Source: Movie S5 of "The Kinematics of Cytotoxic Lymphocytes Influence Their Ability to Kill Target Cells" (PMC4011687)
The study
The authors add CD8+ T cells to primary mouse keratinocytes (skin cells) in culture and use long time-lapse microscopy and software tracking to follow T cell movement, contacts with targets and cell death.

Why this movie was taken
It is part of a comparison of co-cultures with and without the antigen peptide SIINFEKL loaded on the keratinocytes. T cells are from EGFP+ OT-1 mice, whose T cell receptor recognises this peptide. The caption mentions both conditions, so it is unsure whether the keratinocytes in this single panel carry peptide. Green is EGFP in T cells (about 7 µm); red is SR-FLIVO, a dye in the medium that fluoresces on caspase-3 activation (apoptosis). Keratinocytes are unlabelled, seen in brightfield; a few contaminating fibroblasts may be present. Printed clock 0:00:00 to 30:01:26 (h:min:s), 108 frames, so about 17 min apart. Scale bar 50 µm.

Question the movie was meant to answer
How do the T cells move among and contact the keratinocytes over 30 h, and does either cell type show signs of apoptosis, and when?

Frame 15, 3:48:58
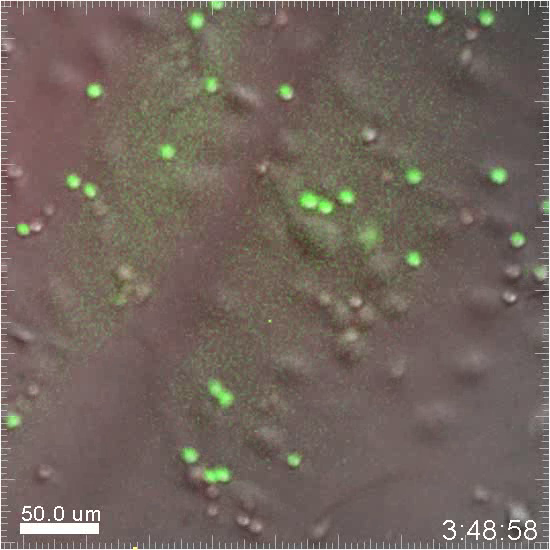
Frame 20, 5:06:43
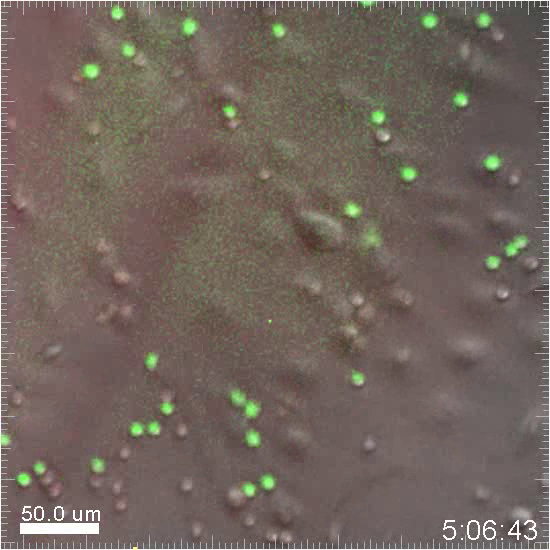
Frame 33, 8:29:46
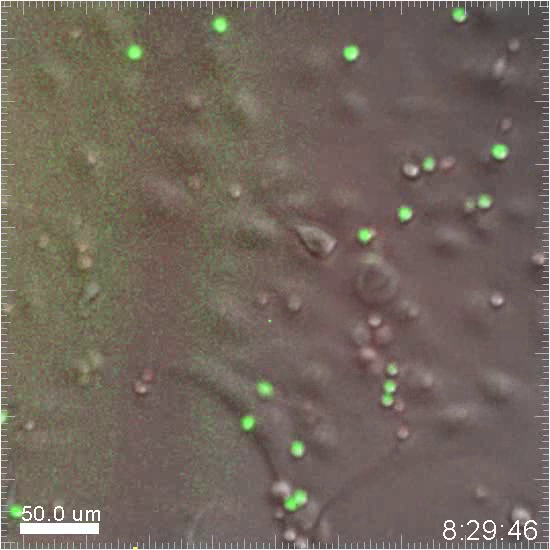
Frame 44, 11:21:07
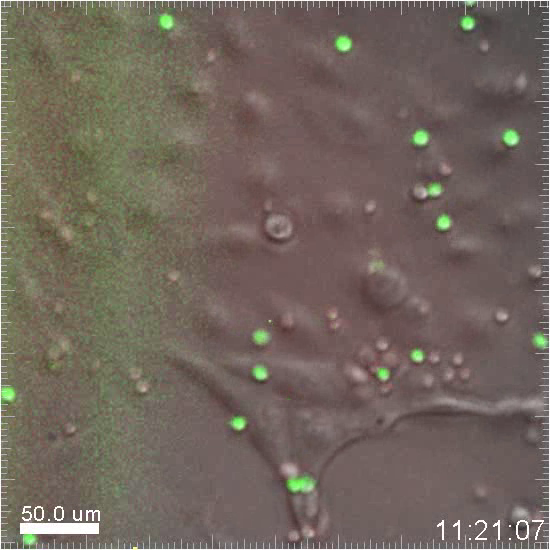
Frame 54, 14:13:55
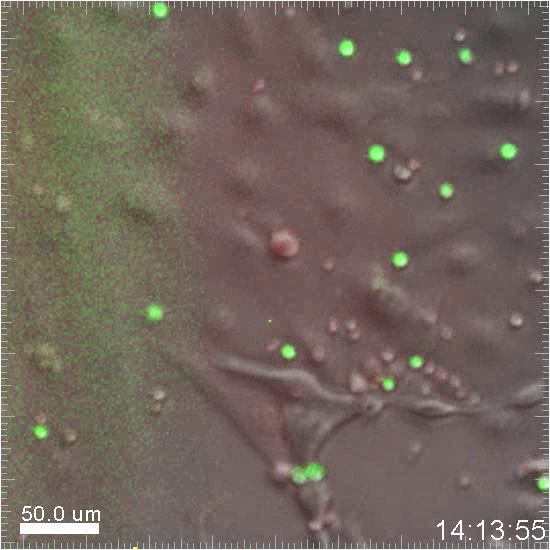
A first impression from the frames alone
The longest T cell arrest is one the notes missed: about 21 h in one place with no caspase signal beneath it. In nearly every sampled panel from 2:32 to 23:38 a bright round EGFP+ cell sits at almost the same site, drifting only about 25 µm in total while other T cells come and go. It lies beside a shadowed, out-of-focus adherent body that shows no clear SR-FLIVO signal. The T cell does not fade. If it is one cell, arrest here lasts longer than on any cell that turned positive, so long contact alone does not predict target death. It could be a non-lytic synapse, a resistant target, an exhausted or non-migrating T cell, or one trapped under or in a fold of the layer. Identity is inferred from position between sampled panels.

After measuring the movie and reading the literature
One T cell lingers about 15 hours, unremarkably
One green T cell near the edge of the picture lingers for many hours with no visible death signal beside it, but its tight stop lasts about 15 hours rather than 21, which is within the attachment time the paper reports, and the movie cannot show that it was touching a target.

Untestable here, and needed for the biology: whether this T cell touches the blurred body, what the body is, whether the T cell is engaged, and what happens after it leaves the picture. What follows concerns 1 cell in 1 movie.

The cell is real and appears to be one cell. Frame-by-frame tracking links it from frame 4 to 94, with steps no larger than about one cell diameter over frames 10-89 and no other green peak within 24 px. The viewed frames agree, and the authors' track overlay shows a continuous path there in all 14 frames viewed.

It is not motionless for 21 h. It wanders over 200 µm for a net 28 µm. The tight stop, within 8 µm, lasts 15.1 h; a 15 µm circle gives 19.1 h. That is the longest of 32 tracks, but tracking was fragmented, and two other T cells reach 15.8 and 15.9 h. The second sits on the lower cell cluster, part of which reddens by about 22 h. Several other tracks are as slow, so slowness alone is not special.

Mean red signal is below local background around the T cell in 16 of 16 frames and over the body in 9 of 9. This is weaker than it sounds: green spill biases it down, red illumination is dimmer at this edge, and my positive controls were peak values elsewhere or small particles. No keratinocyte-sized positive tests this spot. The body looks persistent only from about frame 37 (9 of 10 patch pairs alike, no null). At frames 87-94 a larger T cell arrives and the focal cell leaves.

The paper makes the stay ordinary: death on average 21 h after attachment, mean attachment near 23 h with peptide (Fig 5B), and about a quarter of targets surviving 30 h (Fig 5A). A 15 h stay without caspase lies inside that lag. A later paper with the same assay already separates attachment from death, and non-lethal contacts are well documented with tumour targets.

I favour a normal, censored attachment, with a slow T cell resting on the layer as the main rival. A non-lytic synapse, exhaustion or resistance is not excluded but nothing favours it. Figs 4 and 6-8 were not viewed, and no other movie gave an independent test. Score: low.

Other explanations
(1) No engagement: a slow or non-migrating T cell resting on the layer, about 22%. For: no resolved contact; several other tracks are as slow. Against: longest confinement of 32 tracks. (2) Non-lytic synapse, resistant target or exhausted T cell, about 5%. For: no red rise detected. Against: shorter than the average lag; no engagement readout; fate censored. (3) Several T cells exchanging, about 3%: against it, continuous linking and S6. (4) Overlapping with any of the above: red missed through defocus, green spill or weak red illumination at this edge, up to about 15%; a same-measure positive control at the edge is missing. Edge and ruler occlusion matter only from about frame 90.

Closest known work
PMC4011687 (source, opened): attachments averaging 21-23 h in the same system; does not single out this cell. PMC5814191 (passages opened), nearest separate paper: same keratinocyte assay; caspase-3 inhibition stopped B6 keratinocyte apoptosis, and anti-TNFα abolished killing without changing attachment duration, so attachment and death are already separable. PMC8410835 (passages opened): OT-1 cells; 60-70% or over 90% of individual contacts followed by target survival; tumour targets and, in vivo, short contacts (median 15 min). PMC5520949 (passages opened): early arrest of T cells in grafts. Left as new: only this one unexplained, censored example.

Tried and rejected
Exchange of cells: not supported by linking or S6. Strict 21 h arrest: 15.1 h at 8 µm, 19.1 h at 15 µm. Stage drift: registration gave tens of px of cumulative shift, contaminated by layer movement; net result 28 to 32 µm. Same body from frame 10: not supported by texture correlation. 'Longer than on any cell that turned positive': compared with only 1 T cell on a positive target (19.1 against 15.9 h at 15 µm; 15.1 against 11.2 h at 8 µm); other positives not measured. Dwell in other movies: tracker not validated. Growth of the green spot: display saturates and other late T cells also look larger, not pursued.

